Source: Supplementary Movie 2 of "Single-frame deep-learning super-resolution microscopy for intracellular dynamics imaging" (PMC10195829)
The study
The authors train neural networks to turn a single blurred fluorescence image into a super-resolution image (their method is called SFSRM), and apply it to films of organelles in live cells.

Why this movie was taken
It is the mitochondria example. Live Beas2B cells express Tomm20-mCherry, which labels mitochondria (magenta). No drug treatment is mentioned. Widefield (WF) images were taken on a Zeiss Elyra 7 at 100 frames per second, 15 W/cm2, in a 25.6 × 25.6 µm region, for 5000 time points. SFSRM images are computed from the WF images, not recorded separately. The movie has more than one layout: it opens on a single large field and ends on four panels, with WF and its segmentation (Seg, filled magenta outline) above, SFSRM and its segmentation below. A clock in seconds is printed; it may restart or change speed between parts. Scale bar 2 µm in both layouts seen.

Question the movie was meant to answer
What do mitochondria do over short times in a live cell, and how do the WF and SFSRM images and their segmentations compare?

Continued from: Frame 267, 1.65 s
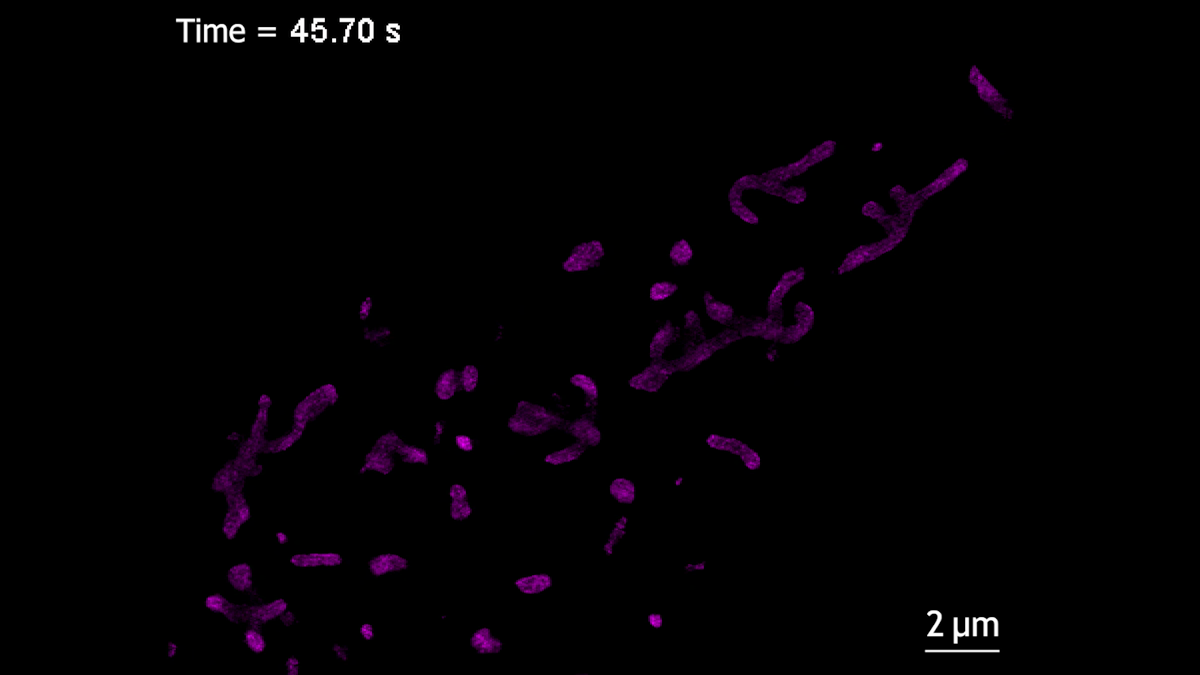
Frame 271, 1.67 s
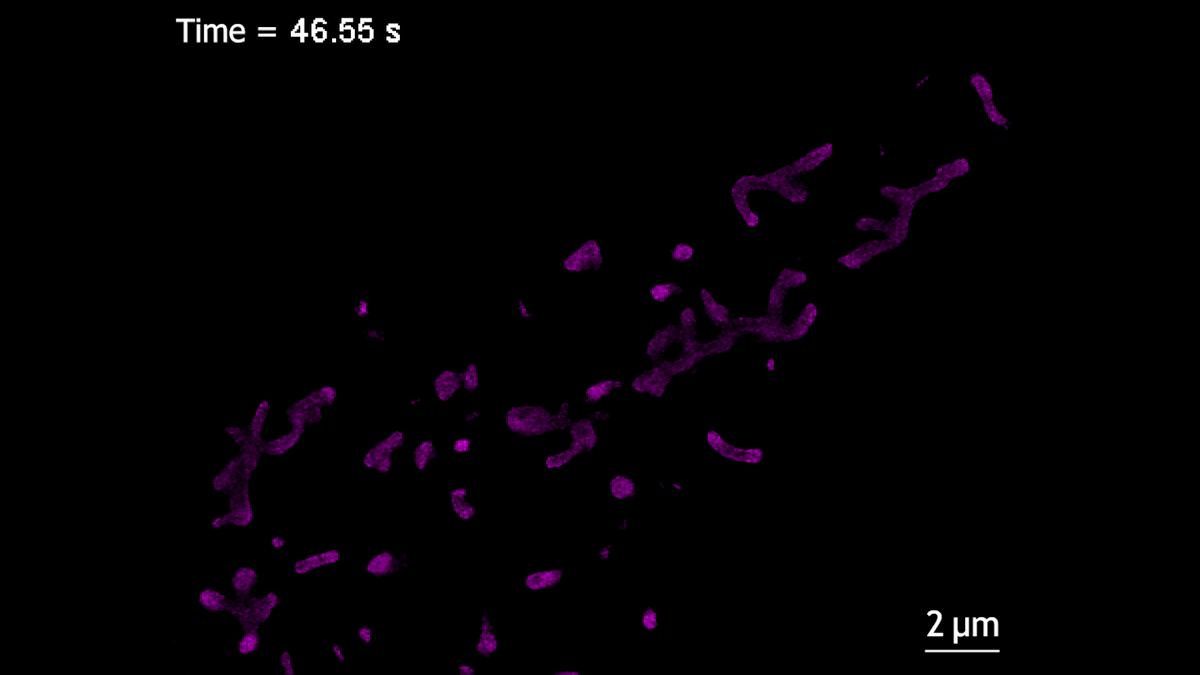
The strongest fission candidate so far is in the mid-band cluster. Its curled upper arm, already thinned to a faint trace, still has a weak link at 46.10 s; by 46.55 s the tip is free and has shifted about 0.5 µm toward the long branched tubule. Thinning, separation and recoil fit Drp1 constriction, perhaps aided by a pull on the tip. Still, the neck may have left focus, and one separated frame cannot settle it.

The arch to its left also parts into two bodies at 46.55 s, so its earlier join was not lasting. The dumbbell below splits at 46.10 s and is one curved body again 0.45 s later, confirming that such gaps close too fast to count as division. Near the lower edge, round bodies merge with a bent rod into a four-lobed shape, probably by overlap.

The short rod right of the cluster straightens and bows again, while another rocks back and forth, showing small reversing forces. A thin rod between them fades nearly away, probably by leaving focus.

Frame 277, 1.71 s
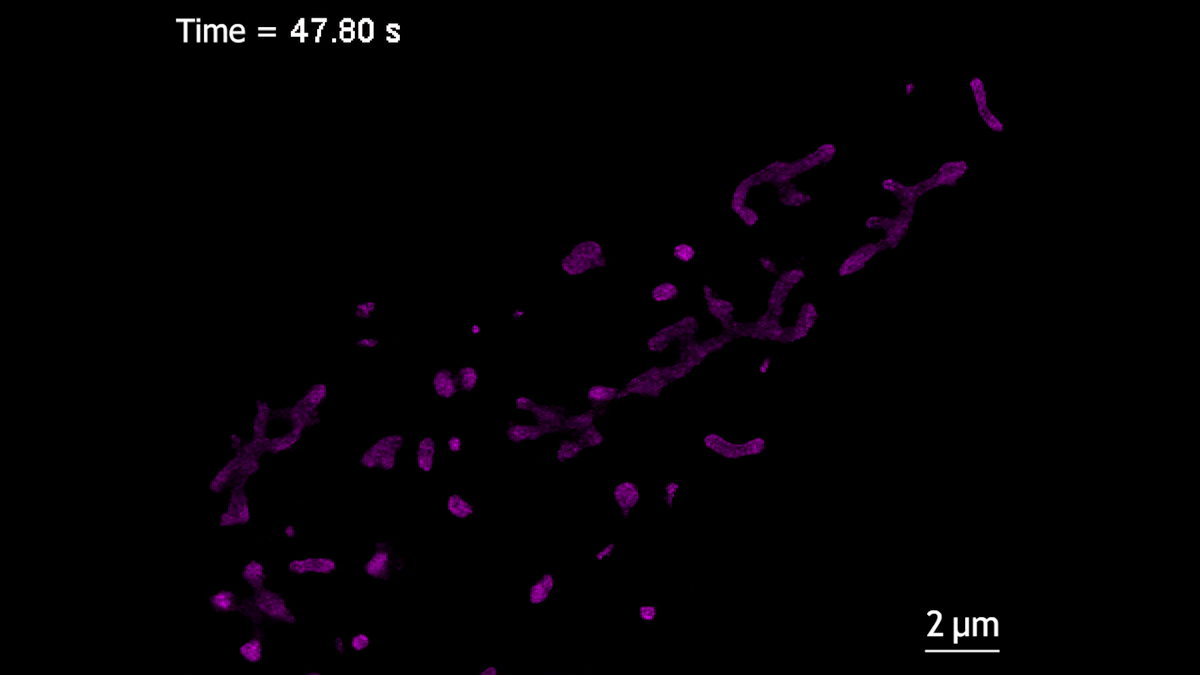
The mitochondria keep making and breaking contacts, and the mid-band fission candidate weakens. Its freed tip is still separate at 46.95 s, meets its parent cluster again by 47.35 s, and by 47.80 s also touches the long branched tubule through a thin neck. Re-fusion after division is possible, but a small mitochondrion bumping between two neighbours explains this more simply. The cluster itself becomes continuous from 46.95 s, then spreads two arms at its inner end, probably overlapping or tilting tubules.

The long branched tubule breaks mid-length at 47.35 s and is continuous 0.45 s later, so that gap does not show division. Near the lower edge, one lobe leaves the four-lobed shape by 47.35 s and stays apart, supporting overlap. The arch's two bodies also remain separate, now for over a second.

A short rod below the cluster pivots about 50° after 46.95 s while its centre moves only about 0.3 µm, consistent with force acting unevenly along it rather than sustained transport.

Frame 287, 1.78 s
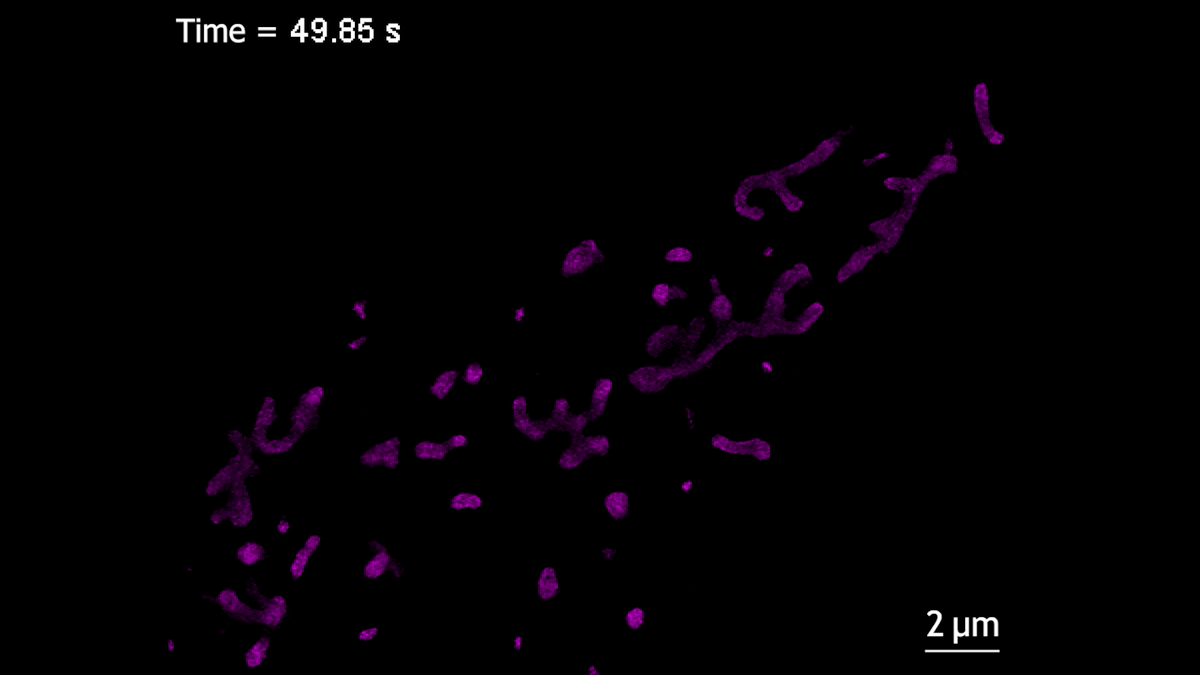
The mitochondria still move mainly by bending, turning and exchanging contacts. The tip that bridged two mid-band neighbours releases the long branched tubule by 48.20 s and is an upright arm of its parent cluster by 49.85 s, which strengthens the reading of bumping over fission. The long tubule gaps at mid-length at 48.20 s, still has only a faint trace across the gap at 48.60 s and is whole by 49.05 s. This repeated opening at one place could mark two touching tubules or a stretch that dips out of focus.

Below the former arch, an oval meets a small round body by 48.60 s and turns almost into line with it. Their narrow link holds through 49.85 s, so fusion is possible, but touching looks the same. At the inner end, the cluster's ring opens into a U by 49.45 s, again suggesting contact. Near the lower edge, another lobe leaves the four-lobed shape by 48.60 s and stays apart, supporting overlap.

The small mitochondrion that reversed earlier makes one more short run of about 0.7 µm, at roughly 0.85 µm/s, from 48.20 to 49.05 s. A nearby short rod swings about 70° after 48.60 s while its centre moves only about 0.3 µm, so uneven pulling or jostling is likelier than transport.

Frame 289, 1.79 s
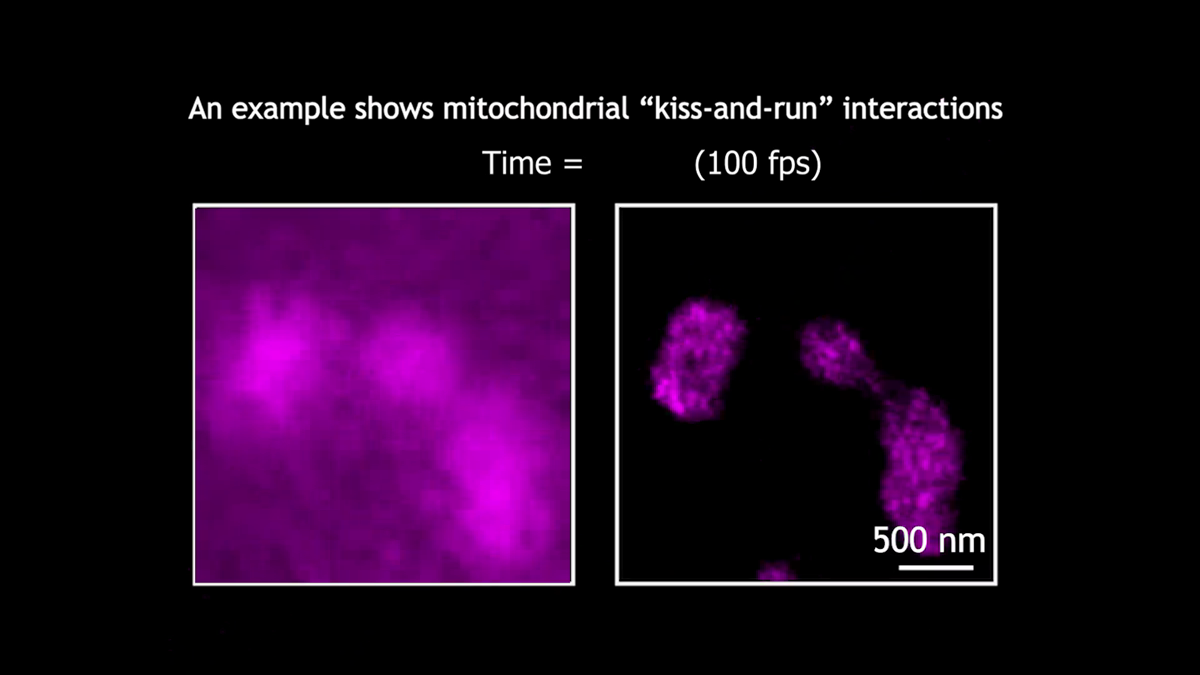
The movie now cuts to a close-up of a few mitochondria that the authors call "kiss-and-run". The clock is blank, so differences from the last frame are not events. A small round mitochondrion, about 0.45 µm across, joins a longer one, about 1.1 µm, through a neck roughly 0.1-0.15 µm wide, while an oval mitochondrion lies about 0.4 µm away on its other side. WF shows the three bodies, but its blur bridges the joined pair without resolving a neck, so that width rests on SFSRM inference.

In other cells, kiss-and-run means transient fusion, needing OPA1 at the inner membrane, that lets mitochondria share soluble contents before parting with their shapes little changed. That makes brevity alone a poor argument against fusion, and my earlier notes leaned on it too heavily: it excludes only lasting fusion. Here the neck could be a membrane bridge, two touching outer membranes or a constriction before division, and Tomm20 cannot show whether contents pass.

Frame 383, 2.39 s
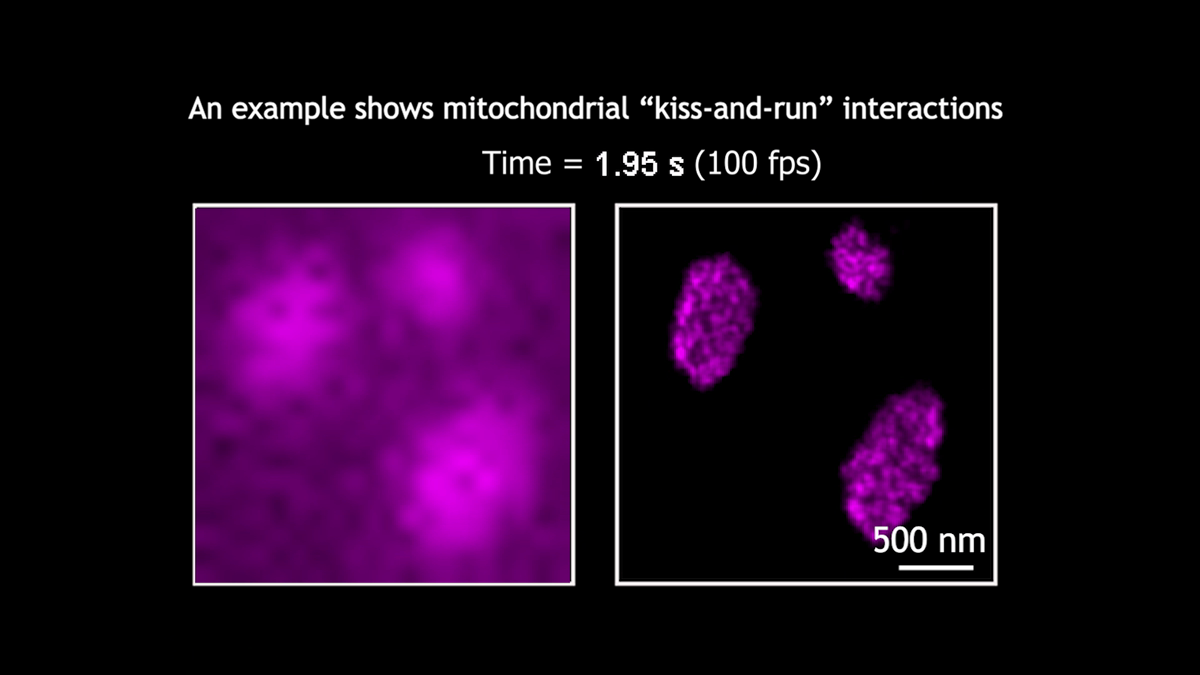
The small round mitochondrion lingers between two partners, then leaves both. In the first 1.1 s SFSRM draws it joined to the oval, the longer one, both or neither, and this pattern usually changes between images only 0.04 s apart. Membranes are unlikely to fuse and divide that often, so single bridges probably reflect noisy inference between bodies lying very close. WF shows a slower and more trustworthy exchange: the dim gap toward the oval nearly fills around 0.12-0.35 s, then the gap toward the longer one is the fuller from about 0.6 to 1.1 s. From about 1.15 s both gaps deepen and, except for one image near 1.46 s, the small body is free.

The oval "kiss" therefore lasts only a few tenths of a second. Fusion-fission pairs in other cells have been followed over tens of seconds, though with images 15-20 s apart (PMC3359327). Repeated docking, perhaps mitofusin tethering, seems likelier here than full fusions, but Tomm20 cannot decide. The back-and-forth contact also weakens my earlier constriction-before-division option.

After 0.99 s the small body moves about 0.7 µm away, unevenly, at roughly 0.7 µm/s. The longer one swings about 40°, mostly around the separation, and the oval shifts less. A motor pull probably helped break the contact.

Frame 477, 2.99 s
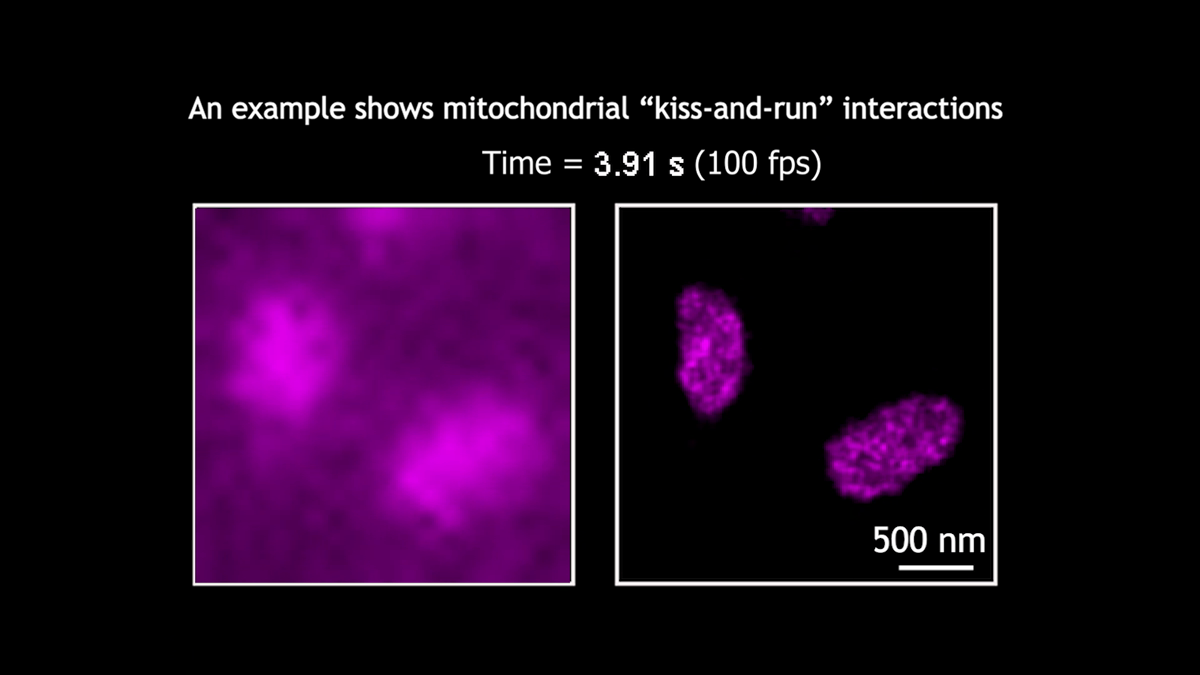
The small mitochondrion completes the "run". It touches neither former partner again and slips out of the cropped view, although by the end WF still shows signal at the edge, so it is leaving the crop rather than simply the focal plane. It first covers at least 0.3 µm between 1.95 and 2.57 s, roughly 0.5 µm/s, then lingers at the edge until 3.24 s and is almost gone by 3.57 s. This stop-and-go travel fits motors engaging and pausing on a microtubule, though neither is labelled. The faint thread it trails at 3.57 s is too brief to count as a pulled-out tubule.

The two former partners stay apart and keep their shapes. The longer one first rocks about 10° each way, then turns about 25° between roughly 3.1 and 3.3 s, in WF as well as SFSRM, with its centre moving only about 0.1 µm. Meanwhile the oval slides about 0.2 µm the opposite way from the small body, so drift is unlikely. Since the main turn comes about 2 s after contact ended, separate cytoskeletal forces are likelier than recoil.

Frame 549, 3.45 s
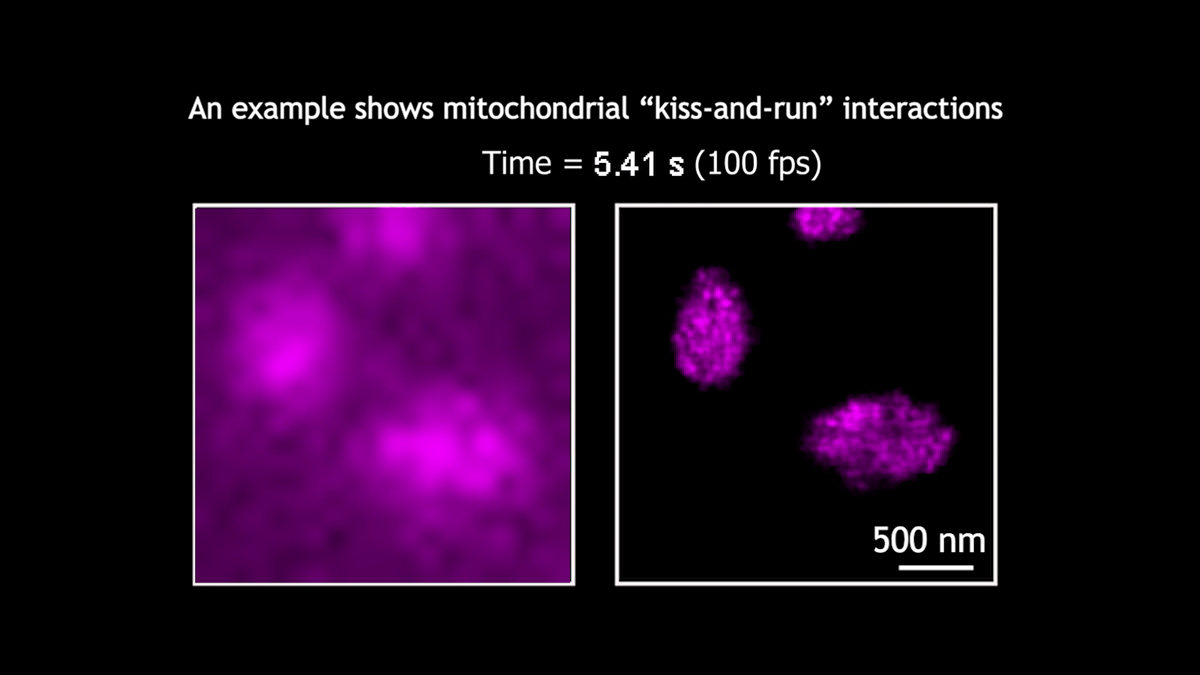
The small mitochondrion's "run" reverses and brings a second, very brief contact. A small body slips back in from about 4.0 s at the edge where it left. It is probably the same organelle, so my note calling the run complete was premature, although its path outside the crop is unseen. A thread points at the oval, the nearer former partner, at 4.12 s. By 4.41 s the two lie within about 0.1 µm, and from 4.45 to 4.54 s SFSRM draws a broad bridge in all three sampled images. WF agrees that they are closest then, as the dim gap between them is at its fullest. By 4.58 s they are apart and the small body backs off to the edge. Three images in a row outlast most single bridges in this close-up, so contact is credible, but about 0.1 s favours a touch or tether over fusion.

Such back-and-forth movement fits opposing motors, or a loose tether to something outside the crop. Separately, the farther partner tilts about 10°, then swings back roughly 30° just after 4.91 s with little net travel, so its pivoting does not need contact with the small body.

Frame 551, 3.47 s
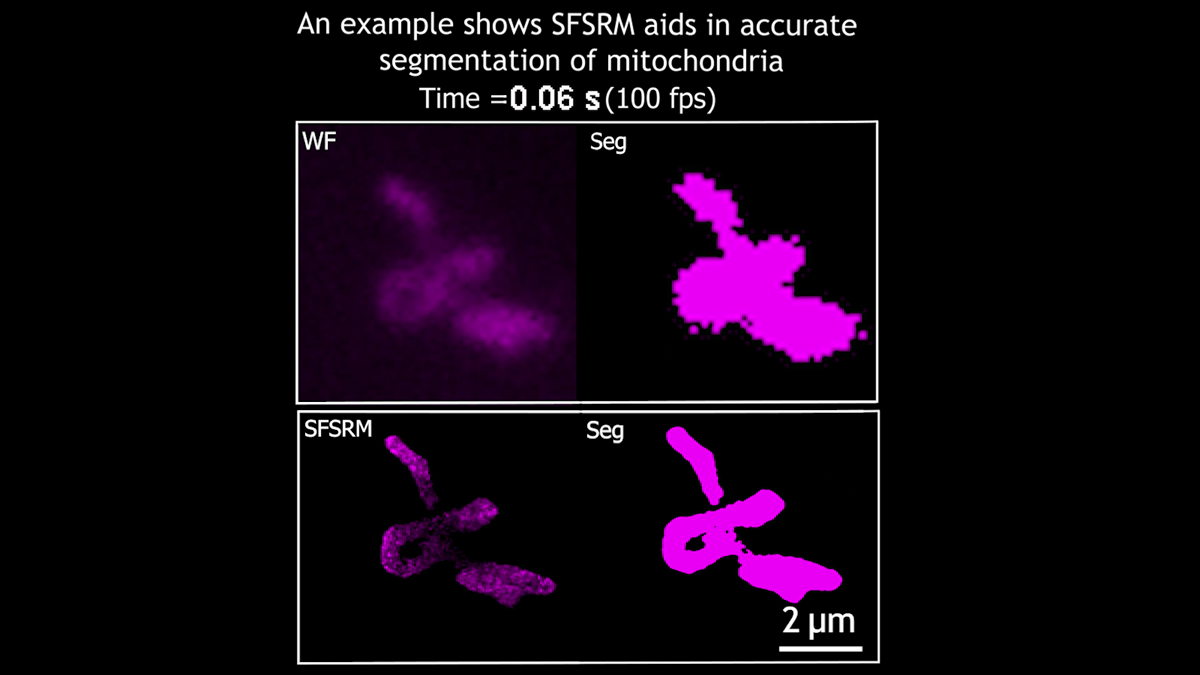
The movie cuts to another mitochondrial group and restarts its clock, so differences from the last frame are not events. A bent rod about 1.9 µm long points its narrow end at a tubule that curls back on itself, and a spindle-shaped mitochondrion about 2.4 µm long lies beside the curl. The WF segmentation fuses all three into one solid mass, which would wrongly suggest a single large mitochondrion. SFSRM separates the rod by only about 0.1 µm, a gap that rests on inference, and keeps a hole about 0.4 µm wide inside the curl. WF itself is dimmer there, so the hole is probably real.

The curl is likely a flexible tubule whose end lies near its own side; ring-shaped mitochondria can accompany stress in other cells, but one frame does not show that here. A dim, ragged bridge joins curl and spindle even in the SFSRM segmentation, so it could be contact, a thin out-of-focus tubule or a membrane link.

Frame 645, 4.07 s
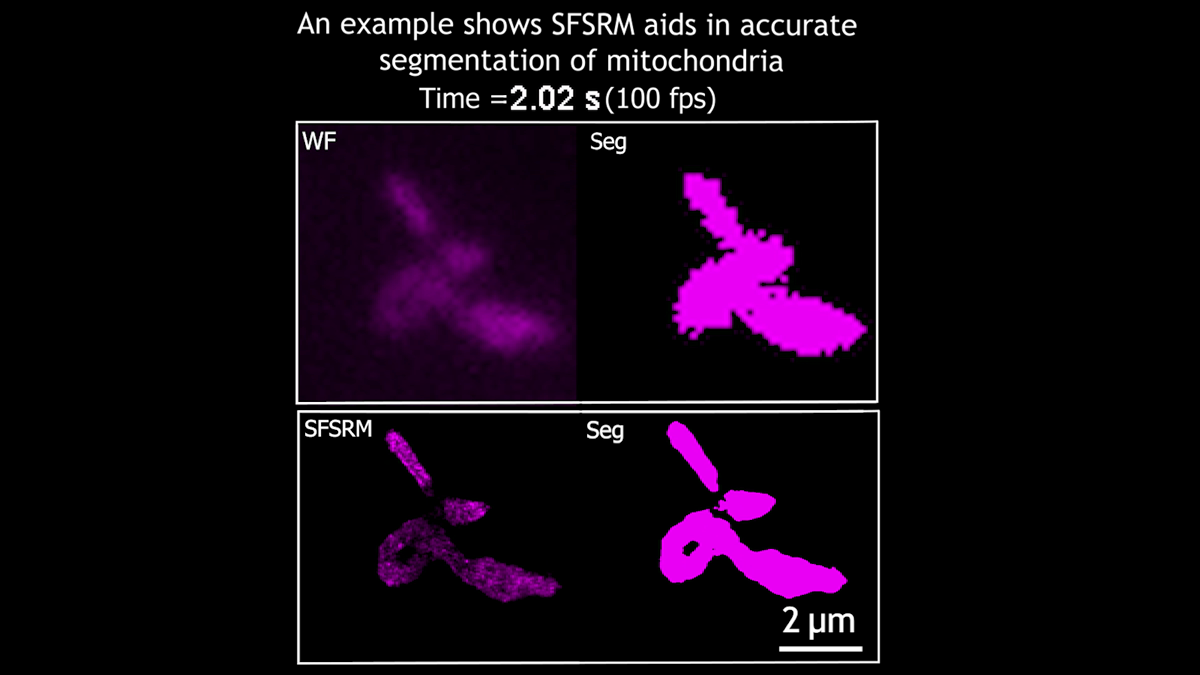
The mitochondria mostly hold their places while SFSRM keeps redrawing the joints between them. Over these 2 s the oval at the curl's upper side is linked to the rod, the curl, both or neither, and that pattern changes about 25 times in 48 images sampled 0.04 s apart. Such switching is far likelier to be unstable inference between touching bodies than repeated fission and fusion. Averaged over a few images, both WF and SFSRM show the upper arm as a distinct, brighter oval about 1.2 µm long lying against the curl, so my reading of it as part of the curl was probably wrong.

The rod and oval already look joined at 0.14 s and often from about 0.56 s. Only around 1.8-2.0 s do gaps persist, with the oval free of both partners in five of six images, and raw WF also dims between oval and curl, so a real but brief parting is likely. The curl and spindle stay continuous in every image despite the ragged bridge at the start, which favours one looped tubule, though firm contact would look the same. The hole is open at first, mostly filled from about 0.5 s and open again by 2.02 s, perhaps as the loop tilts. WF segmentation keeps the whole group as one mass throughout, hiding all of this.

